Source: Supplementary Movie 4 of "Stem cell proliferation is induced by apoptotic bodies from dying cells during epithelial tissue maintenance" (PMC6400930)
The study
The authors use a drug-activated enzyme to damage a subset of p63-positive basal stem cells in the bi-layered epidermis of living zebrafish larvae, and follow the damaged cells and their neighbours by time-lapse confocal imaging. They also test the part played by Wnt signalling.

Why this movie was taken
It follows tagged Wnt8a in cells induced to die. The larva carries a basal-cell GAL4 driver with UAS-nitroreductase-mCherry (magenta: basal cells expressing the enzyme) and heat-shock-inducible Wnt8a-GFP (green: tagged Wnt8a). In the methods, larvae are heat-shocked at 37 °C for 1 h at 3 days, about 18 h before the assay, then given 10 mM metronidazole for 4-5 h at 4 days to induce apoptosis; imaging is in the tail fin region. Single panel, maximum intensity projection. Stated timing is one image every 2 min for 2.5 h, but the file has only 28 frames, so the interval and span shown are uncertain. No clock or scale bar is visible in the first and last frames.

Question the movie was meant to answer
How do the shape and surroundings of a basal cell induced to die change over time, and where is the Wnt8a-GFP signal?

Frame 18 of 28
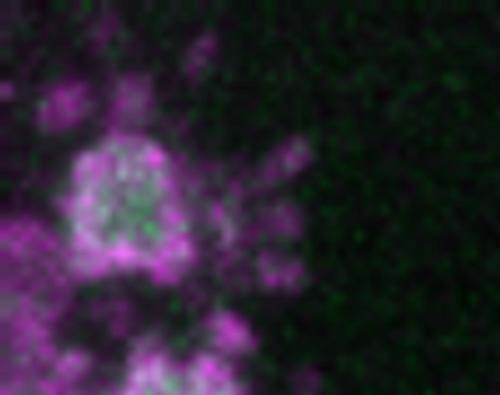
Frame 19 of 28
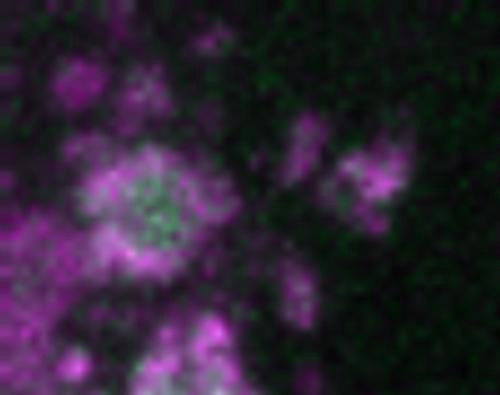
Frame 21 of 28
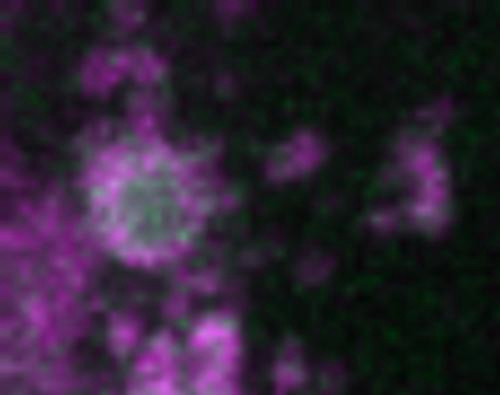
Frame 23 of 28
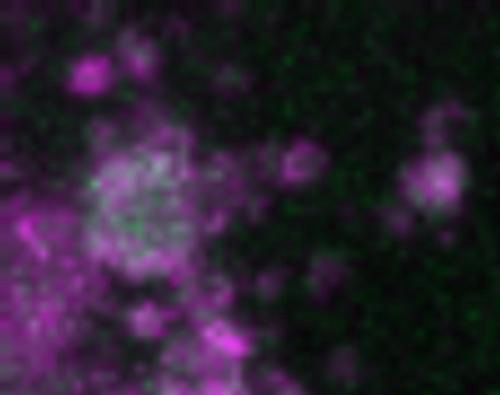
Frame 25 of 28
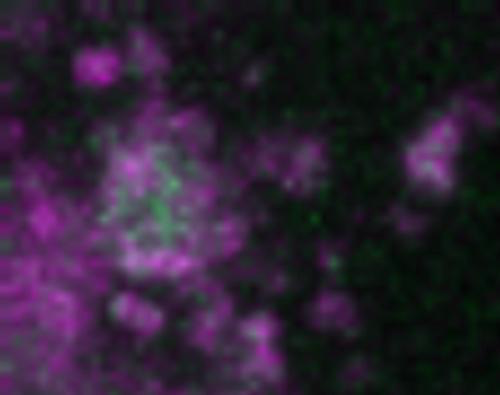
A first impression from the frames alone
A far-travelled fragment probably carries Wnt8a-GFP, while similarly bright debris does not. Seen: at frame 18 the open-side lobe gives way to several fragments. From frame 19 an outer mass well away from the body keeps GFP overlap through movement, stretching and compaction, with a dip at frame 27. My earlier display readings were about 0.44 GFP per unit mCherry for this mass, against about 0.17 for the bright round body above. Established: Wnts are lipid-modified and spread poorly by free diffusion. Inference: membrane-bound apoptotic bodies could carry the ligand beyond contact range and deliver a proliferative cue to specific neighbours. The loading is selective, because the shed head of the top lobe shows no GFP excess.

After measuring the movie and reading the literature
Wnt-tagged fragment far from a dying cell
In one movie, one fragment lying about 13-16 µm from a dying skin stem cell carries tagged Wnt8a at about the level of that cell's own lobe, while one equally bright round body carries much less; the source paper's Figure 5c already marks this fragment with an arrowhead.

What could not be tested comes first. The movie has no mCherry-only control, no single sections, no fragment lineage and no labelled recipient. The one origin test possible went against the reader: mCherry in the outer region jumps from 37k to 594k between frames 18 and 19 with no matching loss nearer the cell. Release of this mass from this cell is therefore not filmed; it may have come from another depth, another cell, or across missing frames.

When a basal stem cell in larval zebrafish skin dies, it breaks into apoptotic bodies that neighbours eat. The authors propose that these bodies carry Wnt8a. The first reader noticed an outer fragment with tagged Wnt8a and a bright round body without it.

That contrast is real in the pixels, for one outer mass and one round body in one movie. The outer mass is GFP-positive in 10 of 10 frames, with green lying on its mCherry (r 0.85-0.93). Slopes of green on mCherry are 0.43 ± 0.04 for it, 0.32 ± 0.04 for a middle fragment and 0.10 ± 0.06 for the round body. The frame 27 dip is scatter.

Selective loading is not supported. Measured the same way, the outer mass (0.45 ± 0.03) is no richer than the dying cell's right lobe (0.48 ± 0.05), so ordinary inheritance of peripheral material is enough. Of 11 tracked objects only the round body is clearly low, and the top lobe, its supposed source, is at 0.35 ± 0.05. A spot near the upper-left edge is already low in 6 of 6 earlier frames (0.15-0.27), which suggests a separate, low-expressing source, although identity through frames 13-15 is uncertain. Against my reading, the middle fragment and top lobe are both lower than the outer mass, so modest uneven inheritance remains possible. Part of any body's green may also be baseline, since the paper's no-heat-shock bodies are not at zero.

The outer mass lies about 13-16 µm from the cell centre by the figure's scale bar, which I judge to be roughly one cell away; 'beyond contact range' is not established. In the paper, a filopodium leaves a body in a neighbour within 3 minutes.

The main point is already published. Fig. 5c arrowheads this mass in merge and green, and its legend says the body contains Wnt8a-GFP; Fig. 5d shows a wide spread of GFP per body. Uneven cargo in apoptotic fragments is known in monocytes, and tagged Wnt8a several cell diameters from living source cells is known. What is left is an unreported comparison between two fragments of unproven common origin.

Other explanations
1. Selective loading among fragments of one cell (about 10%). For: slopes 0.43, 0.32, 0.10 at similar mCherry; middle and top-lobe values below the outer. Against: outer is not above the right lobe (0.45 vs 0.48); only 1 of 11 objects is clearly low and it is not traced to this cell; top-lobe material carries GFP.
2. The outer mass came from another cell or depth, or frames were dropped (about 35% for its origin; compatible with the main explanation). For: abrupt appearance without matching loss; 28 frames against about 75 implied by the legend. Against: its ratio fits this cell's lobe; nearby fragments move out at the same time.
3. Bleed-through or autofluorescence as the whole signal (about 10%). For: no mCherry-only control; the paper's no-heat-shock bodies read about 0.26 against about 0.44 on its own scale, so part of any body's green may be baseline. Against: same-mCherry objects differ about 4-fold by slope in the same frames. The round body's residual green could be wholly baseline.
4. Compression, saturation or noise (<3%). No saturation after frame 2; null-disc SD 2 units.
5. Engulfment by a macrophage or neighbour moving the mass, or quenching GFP in the round body (about 10%). No recipient label to test it.

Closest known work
PMC6400930 (source; opened): nearest. Same movie, same fragment arrowheaded, same inference that bodies carry Wnt8a to neighbours. Left over: only the within-frame comparison of one outer mass with one low-GFP body.
PMC11578469 (opened, one keyword passage): same system, vesicles carry Mif; cites the Wnt8a role and the Hydra Wnt3 hypothesis.
PMC4490561 (opened, passages): in dying monocytes nuclear content is excluded from beaded protrusions and mitochondria are sporadic, so uneven cargo is a known kind; no Wnt.
PMC3888416 (opened, passages): tagged Wnt8a puncta up to 3 cell diameters from living source cells, linked to filopodia.
PMC6086664 (abstract only): Wnt8a on cytonemes of living cells.
PMC5974173 (abstract only): apoptotic vesicles heterogeneous in cargo.

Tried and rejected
Rejected as explanations: saturation, channel misregistration, background choice (local ring, corner and slope agree that outer is above middle and middle above round body), display non-linearity. Tested and not supported: release of the outer mass from the visible lobe by mCherry budget; descent of the round body from the top lobe. My first comparison of outer mass with rim mixed two background methods; it was redone with one method and held. Movie 1 failed as a bleed-through control because its green display is empty. The core GFP ratio falls from about 1.3 to 0.9, which could be bleaching or loss.

